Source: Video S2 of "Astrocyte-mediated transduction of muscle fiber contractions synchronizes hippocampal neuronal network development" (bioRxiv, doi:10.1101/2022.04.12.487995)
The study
The authors grow primary mouse skeletal muscle cells in a dish, collect the medium around them, and apply it to primary mouse hippocampal cultures to test what muscle-derived factors do to neurons and astrocytes.

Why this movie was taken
To check the muscle cultures under a drug used in a control experiment. Myoblasts from hindlimbs of 4-week-old CD1 mice were grown on Matrigel-coated dishes and differentiated into myotubes, to the stage at which untreated cultures contract spontaneously. This culture is in 10 µM BTS (N-benzyl-p-toluene sulphonamide), a reagent that acts on skeletal muscle myosin II. A companion movie, Video S1, shows muscle without BTS. Single panel, greyscale widefield transmitted-light imaging, with no fluorescent marker. Scale bar (white, lower right) 50 µm. 200 frames; the frame interval and total duration are not stated and no clock is printed. The file was matched to Video S2 by its supplied caption; the frames carry no treatment label.

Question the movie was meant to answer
What movement, if any, do the muscle cells show in the presence of 10 µM BTS?

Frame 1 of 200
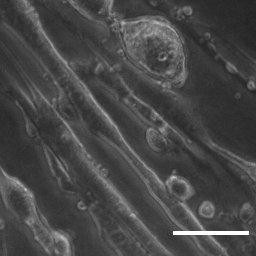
These are primary mouse myotubes, long syncytia made by fusion of myoblasts, lying side by side on Matrigel and running past both edges of the roughly 170 µm field. Several are about 10–15 µm wide. Among them sit thin spindle-shaped cells, probably unfused myoblasts or fibroblasts, and small rounded cells that may be loosely attached or dying. The large, roughly 40 µm rounded body tapering to a strand at one end could be a swollen or retracted myotube; one frame cannot say.

In mature cultures of this kind, spontaneous action potentials open ryanodine receptors through the voltage sensor in the membrane, calcium leaves the sarcoplasmic reticulum, troponin uncovers actin, and myosin II pulls the filaments together, so the myotube twitches. BTS acts at the last step: in other work it slows phosphate release from skeletal myosin II, keeping heads from binding actin strongly, while calcium release is largely spared. The movie therefore tests whether force output is lost, and cannot show whether the cells still fire.

At this moment the myotubes are elongated, aligned and apparently attached, so the machinery for twitching is plausibly in place. Striations are not resolved, and a still frame cannot distinguish a silenced myotube from one between twitches.

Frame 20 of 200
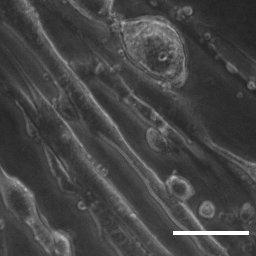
The myotubes produce no shortening over this stretch: their edges, and the rounded cells and granules lying against them, hold the same positions to within about 0.1 µm at every frame, and the large rounded body keeps its outline. A twitch would pull on a fibre along its length and tug at whatever is attached to it, and neither is seen. One small free particle beside the beaded strand shifts by about 1.2 µm, probably by drift or Brownian motion in the medium, so it is not evidence of contraction.

This stillness is what blocked skeletal myosin II would give, with heads unable to bind actin strongly even if calcium is still being released. It fits equally well with myotubes that are not firing or are between twitches. The untreated companion culture, in another field, has fibres that twitch about every 11 frames, so at the same frame rate one or two twitches would have been expected here. The myotubes also stay extended and show no new retraction or blebbing, so acute damage is not an obvious reason for their stillness.

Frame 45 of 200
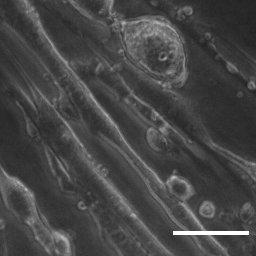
The myotubes still generate no shortening. Their edges hold the same course along their length at every frame, and the rounded cell pressed against one myotube keeps its position and its gap to the free rounded cell beside it. The spindle-shaped cells and the large rounded body also stay in place, so nothing pulls on the layer from a myotube beyond the field either.

The repeated stillness makes slow or sustained shortening unlikely here, including a contracture, the lasting pull that raised calcium would drive if myosin could still bind actin strongly. Brief twitches like those of the untreated companion culture, which move fibres by 0.5–0.9 µm for one or two frames, are also absent, since nothing here moves by more than about 0.15 µm. That fits BTS holding skeletal myosin II in weakly bound states, but resting calcium in quiet myotubes would look the same.

A faint oval outline, probably a myonucleus, is clearer in the myotube below the attached rounded cell. Since the myotube's edges have not moved, slight focus or compression changes explain it better than contraction.

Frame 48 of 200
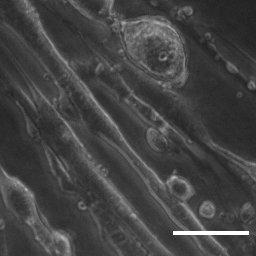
The myotubes remain mechanically quiet across these few consecutive frames. Neither the long myotubes nor the cells and granules attached to them are displaced along the fibre axis and then returned, as a twitch and relaxation would do. The large rounded body also keeps its outline and internal vesicle in place.

This fits skeletal myosin II held in weakly bound states by BTS, but a short window without firing would look the same. Fibres in the untreated companion culture rest for about ten frames between twitches, so three quiet frame steps are compatible with an ordinary pause and do not identify the cause. The faint granules between the free rounded cells keep their places and only flicker in texture. The presumed myonucleus has become less distinct again without any edge movement, supporting the focus or compression explanation.

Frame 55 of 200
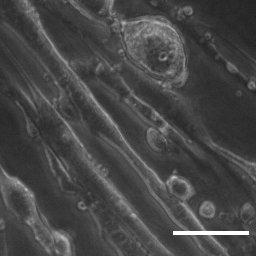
The myotubes again show no twitch or sustained shortening: their edges, the attached rounded cell and the large rounded body hold position to within 0.2 µm through this interval. Only the small free particle beside the beaded strand moves, by about 1 µm, while the strand itself does not. That is probably Brownian motion or drift. It is a useful internal check, because twitches in the untreated companion culture move fibres by a similar 0.5–0.9 µm, so pulls of that size should have shown here too.

One limit remains. A myotube anchored at both ends could develop weak tension with little movement, so stillness shows that shortening is absent or very small, not that force is zero. Skeletal myosin II held in weakly bound states by BTS still fits, and so does a pause in firing; these few frames do not separate them.

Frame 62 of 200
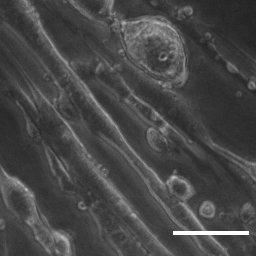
The myotubes remain mechanically silent: none shortens, and the rounded cell pressed against one of them, the beaded strand and the large rounded body all keep their positions through this short run. Even the small free particle beside the strand barely moves this time, so its earlier shifts look like occasional jostling in the medium. The granules between the free rounded cells change slightly in appearance, without any matching movement of the myotube beside them.

All the myotubes in view are still together, so the quiet is not confined to one fibre. That fits BTS acting on skeletal myosin II in every fibre, but a shared pause in firing remains possible. The spindle-shaped cells also keep their spread shape. In other work BTS inhibits non-muscle myosin II only weakly, so their adhesion and tension should be largely spared, although crawling is probably too slow for these few frames to test that.

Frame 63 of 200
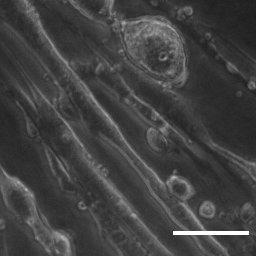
The myotubes do not shorten in this single-frame step. The rounded cell keeps its contact with the myotube beneath it and its gap to its free neighbour, and the large rounded body holds its outline and internal vesicle. Fine texture is redrawn throughout the field at once, in empty medium as well as in loose cells, spindle cells and myotubes, without any edge being displaced. That points to image coding, not to sarcomeres moving.

The biological state is therefore unchanged. Skeletal myosin II held in weakly bound states by BTS still fits, as does a pause in firing, and one more still frame adds little to separate them.

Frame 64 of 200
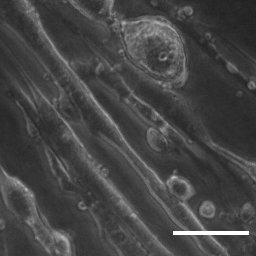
The myotubes again do not shorten in this single-frame step. The rounded cell stays seated against its myotube with the same gap to its free neighbour, and the paired edges of the myotube beneath it keep their spacing. A shortening fibre would have moved that cell along its axis or bulged sideways, and neither is seen. The large rounded body and the spindle-shaped cells are also in place. Fine texture inside the fibres and loose cells shifts slightly again without any edge moving, so it is not evidence of sarcomere activity.

The step therefore extends the mechanical silence by one frame. It remains consistent with BTS keeping skeletal myosin II heads from binding actin strongly, and equally with myotubes that are not firing. Only a calcium or voltage signal, or a return of twitching on washout, would separate these, and this movie has shown neither so far.

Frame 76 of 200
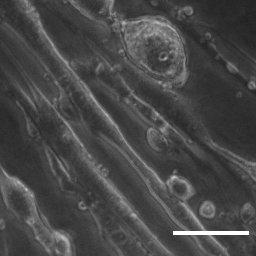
The myotubes stay mechanically silent through these dozen frames. Their edges, the rounded cell seated on one of them and the branched strand leading away from the large rounded body all hold position, with no pull-and-return along any fibre. Only the free particle beside the beaded strand jitters, by less than a micrometre, while the strand stays put, as expected of something loose in the medium. The large rounded body keeps its smooth outline and its internal vesicle in place, so it is not visibly swelling, blebbing or retracting further.

Each additional quiet stretch makes a chance pause between twitches less likely and favours BTS holding skeletal myosin II heads in weakly bound states. In the untreated companion culture one group of fibres twitches about every 11 frames, so at that rhythm and frame rate six or seven twitches would have passed by now. That is a different field, and the frame interval is not stated for either movie, so the comparison is a guide only. Myotubes that do not fire at all would still look the same.

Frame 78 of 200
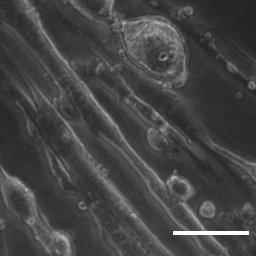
The myotubes stay mechanically silent over these two frame steps. Their edges, the rounded cell seated on one of them, the beaded strand and the large rounded body all hold position, so no fibre is visibly shortening or being pulled by a neighbour. The free particle beside the strand jitters by about half a micrometre without the strand following. The presumed myonucleus below the seated cell is a little clearer again, but texture changes across the whole field without any edge shifting, so this is focus or image coding rather than a nucleus carried along by contracting sarcomeres.

The mechanical state is therefore unchanged. Skeletal myosin II held in weakly bound states by BTS still explains it, as would myotubes that are not firing, and so short an interval barely shifts the balance between them.

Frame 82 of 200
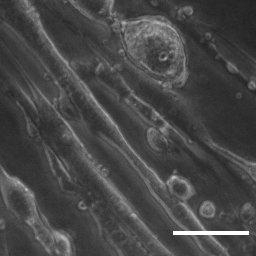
The myotubes remain mechanically silent over these four frame steps. No fibre shortens and recovers: the myotube beside the large rounded body keeps its edge and its attached granules in place at every step, and the rounded cell seated on its myotube further along does not move.

The large rounded body shows the most change, but only in the fine grain of its cytoplasm. Its outline, its internal vesicle and the granules stuck to its margin hold position. If it is a retracted myotube, as I guessed at the start, it is neither pulling on its attachments nor rounding up further. The grain change could include small movements of organelles, but similar flicker elsewhere in the field makes image coding or focus more likely.

The state is therefore unchanged. Skeletal myosin II held in weakly bound states by BTS still fits, as do fibres that are not firing.

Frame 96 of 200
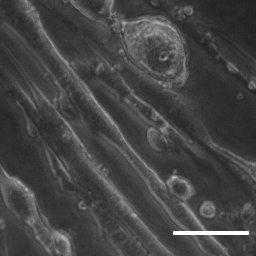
The myotubes stay mechanically silent over these fourteen frame steps, with no fibre shortening and relengthening. The seated rounded cell keeps its place on its myotube, and the large rounded body keeps its outline, internal vesicle and marginal granules. The free particle near the beaded strand moves about 0.7 µm and stays displaced, while the strand does not follow. That is probably Brownian motion or slow drift in the medium. A pull by muscle would more likely carry attached structures along and then let them return.

The silence now spans almost half the recording, across every myotube in view, without visible retraction or blebbing. No single frame shows a fibre displaced by more than about 0.2 µm, so even twitches lasting one frame, like many in the untreated companion culture, are absent. This favours skeletal myosin II held in weakly bound states by BTS over a chance pause between twitches. Myotubes that never fire, or small tension without shortening, would still look the same.

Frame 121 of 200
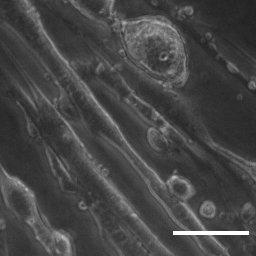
The myotubes stay mechanically silent over these twenty-five frame steps, now past the midpoint of the recording. The rounded cell keeps its seat on its myotube and its gap to the free neighbour, and the granule-studded myotube beside the large rounded body holds its course. The free particle near the beaded strand wanders by up to about 1 µm without the strand following, again probably Brownian motion or drift.

The fibres also keep their extended shape. Loss of cross-bridge force need not make a myotube collapse, because adhesion to Matrigel and the non-muscle cytoskeleton can probably hold it out. Skeletal myosin II kept in weakly bound states by BTS therefore remains a good fit, though fibres that do not fire would look alike. No frame in this stretch shows a local pull above about 0.15 µm, well below the 0.5–0.9 µm twitches of the untreated companion culture.

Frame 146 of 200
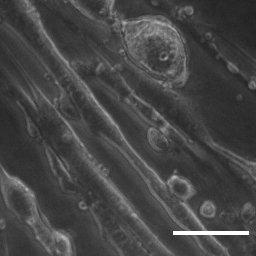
The myotubes stay mechanically silent over these twenty-five frame steps, nearly three quarters of the way through the recording. The granule-studded myotube beside the large rounded body keeps its course, the seated rounded cell keeps its place on its own fibre, and the large rounded body keeps its outline and internal vesicle. The free particle near the beaded strand wanders by about 0.5–0.8 µm; otherwise only fine texture flickers, with no edge displaced.

Spontaneous twitching in such cultures often repeats: in the untreated companion culture one group of fibres shortens about every 11 frames and others less regularly. Nothing comparable occurs here at any frame so far, so repeated contraction above about 0.2 µm is absent in this field and not merely unsampled. Skeletal myosin II held in weakly bound states by BTS remains a good explanation, but myotubes that do not fire would look the same.

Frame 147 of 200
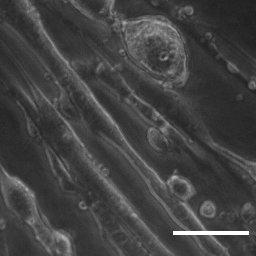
The myotubes remain mechanically silent in this single-frame step. The granule-studded myotube beside the large rounded body keeps its edge and its attached granules in place, and the rounded cell stays seated on its own fibre further along, so no fibre has shortened or been pulled by a neighbour.

Fine texture is redrawn across the whole field at once, including the granule on the margin of the large rounded body, the texture around its internal vesicle and the empty medium. Because none of these structures is displaced, this is image coding, not organelle movement or sarcomere activity.

The biological state is therefore unchanged. Skeletal myosin II held in weakly bound states by BTS still fits, as do fibres that are not firing, and one more frame does not shift the balance between them.

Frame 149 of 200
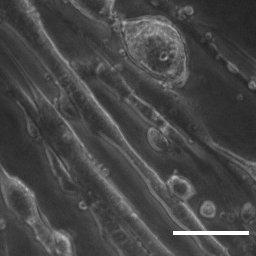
The myotubes stay mechanically silent over these two consecutive frame steps. The granule-studded myotube beside the large rounded body, the strand running from that body and the beaded strand beyond it all hold position at each step, so no fibre shortens or tugs on its neighbours. The free particle near the beaded strand also stays in place.

The large rounded body keeps its outline, and its internal vesicle stays put. The vesicle's rim and the surrounding cytoplasm change only in sharpness, along with texture across the whole field, so this is focus or image coding and gives no evidence of organelle transport or swelling.

Skeletal myosin II held in weakly bound states by BTS still fits, as do myotubes that are not firing. So short a stretch does not change the balance between them.

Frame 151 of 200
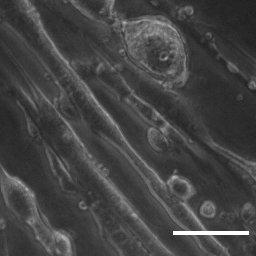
The myotubes stay mechanically silent across these two consecutive frame steps. The granule-studded myotube beside the large rounded body keeps its edge and granules in place, the rounded cell stays seated on its own fibre, and the beaded strand is not tugged, so no fibre has begun, or is part-way through, a twitch. The loose particle near that strand also stays within the frame-to-frame flicker.

The granules, the vesicle in the large rounded body and the faint texture between the free rounded cells soften together without shifting, which is image coding or focus and not organelle movement.

The biological state is unchanged: skeletal myosin II held in weakly bound states by BTS still fits, as do myotubes that are not firing, and so short a stretch does not separate them.

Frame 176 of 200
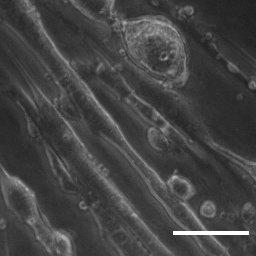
The myotubes stay mechanically silent over these twenty-five frame steps. The granule-studded myotube beside the large rounded body keeps its edge and attached granules in place, and the rounded cell stays seated on its own fibre. The loose particle near the beaded strand wanders by about 0.6 µm at most and ends close to where it began. Only fine texture in the large rounded body flickers, while its outline and vesicle hold still.

No fibre twitches at any frame this late in the recording, so there is no sign of the quiet wearing off. BTS binding is reversible in other work (PMC13327330), but with the drug still in the medium, skeletal myosin II should stay in weakly bound states, and lasting quiet is what that predicts. Myotubes that do not fire would look the same.

The fibres also remain extended and attached, so loss of shortening has not come with visible detachment.

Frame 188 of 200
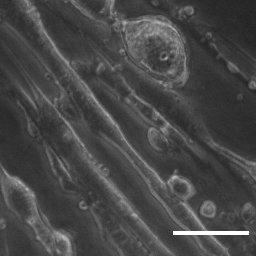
The myotubes stay mechanically silent over these twelve frame steps, close to the end of the recording. The long central fibre keeps its course and its spacing from the thinner process beside it. The curved cell lying against the granule-studded myotube keeps its place, and the seated rounded cell is not tugged. The loose particle near the beaded strand also holds position. A few granules on the fibres look crisper, but they have not travelled along the fibre axis, so this is focus or image coding and not sarcomere shortening.

The stretch is about as long as one twitch cycle in the untreated companion culture, and no frame in it shows even a single-frame pull. Skeletal myosin II held in weakly bound states by BTS continues to fit, as do myotubes that are not firing, and this stretch does not separate them.

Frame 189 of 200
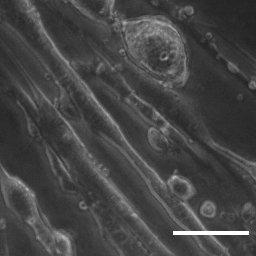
The myotubes remain mechanically silent in this single-frame step. The long central fibre and the thinner process beside it keep their course and spacing, the curved cell stays against the granule-studded myotube, and the seated rounded cell is not tugged, so no fibre has started to shorten or is relaxing from a twitch.

Fine grain along the fibres and between the strands of the granule-studded myotube is redrawn, while the large rounded body and the loose cells change in sharpness too. Since no edge or granule is displaced along a fibre, this is image coding or focus, not sarcomere activity or organelle transport.

The biological state is unchanged. Skeletal myosin II held in weakly bound states by BTS still fits, as do myotubes that are not firing, and one frame does not separate them.

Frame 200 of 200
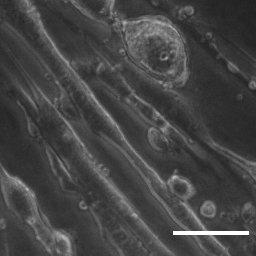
The myotubes stay mechanically silent to the end of the recording. The long central fibre, the thinner process beside it, the granule-studded myotube and the curved cell against it all hold position over these last eleven frame steps, while only fine texture flickers.

In answer to the movie's question, the muscle cells show no twitch, contracture or retraction above about 0.2 µm at any of the 200 frames. The only larger local movement was that of a loose particle, which wandered by about 1–2 µm, probably by Brownian motion or flow. The untreated companion culture, in another field, twitches repeatedly by about 0.5–0.9 µm, so loss of shortening is the outcome expected if BTS holds skeletal myosin II heads in weakly bound states, uncoupling calcium release from shortening. The fibres stay extended and attached, which argues against gross damage as the cause.

Whether they still fire is unknown here. The same fibres before the drug, calcium imaging and recovery on washout would separate blocked myosin from electrical silence; small isometric tension also remains possible.

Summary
These primary mouse myotubes are multinucleate fibres in which action potentials normally release calcium from the sarcoplasmic reticulum, troponin exposes actin, and skeletal myosin II shortens the sarcomeres. In other work BTS slows phosphate release from that myosin and hinders actin binding, reversibly and without altering calcium dynamics (PMC13327330).

From frame 1 to 200 the fibres stay extended, aligned and apparently attached. Followed at every frame, no part of the muscle layer moves by more than about 0.2 µm relative to its surroundings, either briefly or as a lasting contracture. The rounded cell seated on one myotube and the beaded strand are never tugged. The large rounded body keeps its outline and vesicle.

The whole field shifts steadily by about 1 µm over the recording, best explained by stage or dish drift. Only the free particle moves independently, by up to about 1.8 µm, probably by Brownian motion or flow. Duration in seconds is unknown.

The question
In this field in 10 µM BTS the muscle cells show no visible contractile movement: no twitch, contracture or retraction. The untreated companion culture (Video S1) shows what was lost. There, one group of fibres twitches about every 11 frames, others less regularly, each by roughly 0.5–0.9 µm and often for only one or two frames. Movements of that size and length would have been seen here. In other work 5 µM BTS was enough to stop visible nerve-evoked contraction in mouse diaphragm (PMC5130989).

It answers only partly what BTS did. One field was sampled, the untreated fibres are different ones, and fibres that do not fire would look identical. In the companion calcium movies, again other fields, one untreated fibre flashes along its visible length three times, whereas under BTS clear transients appear mainly in two small rounded cells and none along a whole fibre. Reduced firing is therefore not excluded; in diaphragm, nerve-evoked muscle action potentials were also small at 5 µM BTS (PMC5130989), although BTS there also impaired nerve transmission. Isometric tension without shortening could be missed. The fibres' extended shape argues against gross damage.

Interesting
1. The large rounded body, with its tapered strand and internal vesicle, could be a myotube that hypercontracted or detached before filming; in other cultures contraction raises the risk of detachment (PMC11047953). Its persistence would fit damage that BTS does not reverse. Confidence is low; it may not be muscle. Myosin heavy chain, nuclear and viability staining, with imaging from before BTS addition, would test this.

2. Fibres of different width are all quiet. In other work BTS is over 100-fold more potent on fast than on slow skeletal myosin (PMC13327330), so the fibres may share fast-type isoforms, or some may simply not fire. The shared quiet is clear; the isoform idea is a guess. Calcium imaging with electrical stimulation, then isoform staining of the same fibres, would separate these.

3. The beaded strand stays in place with its swellings throughout. It could be a degenerating thin myotube, a fibroblast process or a neurite carried over from the tissue. Its beading is clear; its identity is not. Desmin, vimentin and βIII-tubulin staining, with annexin V, would identify it and show whether it is dying.

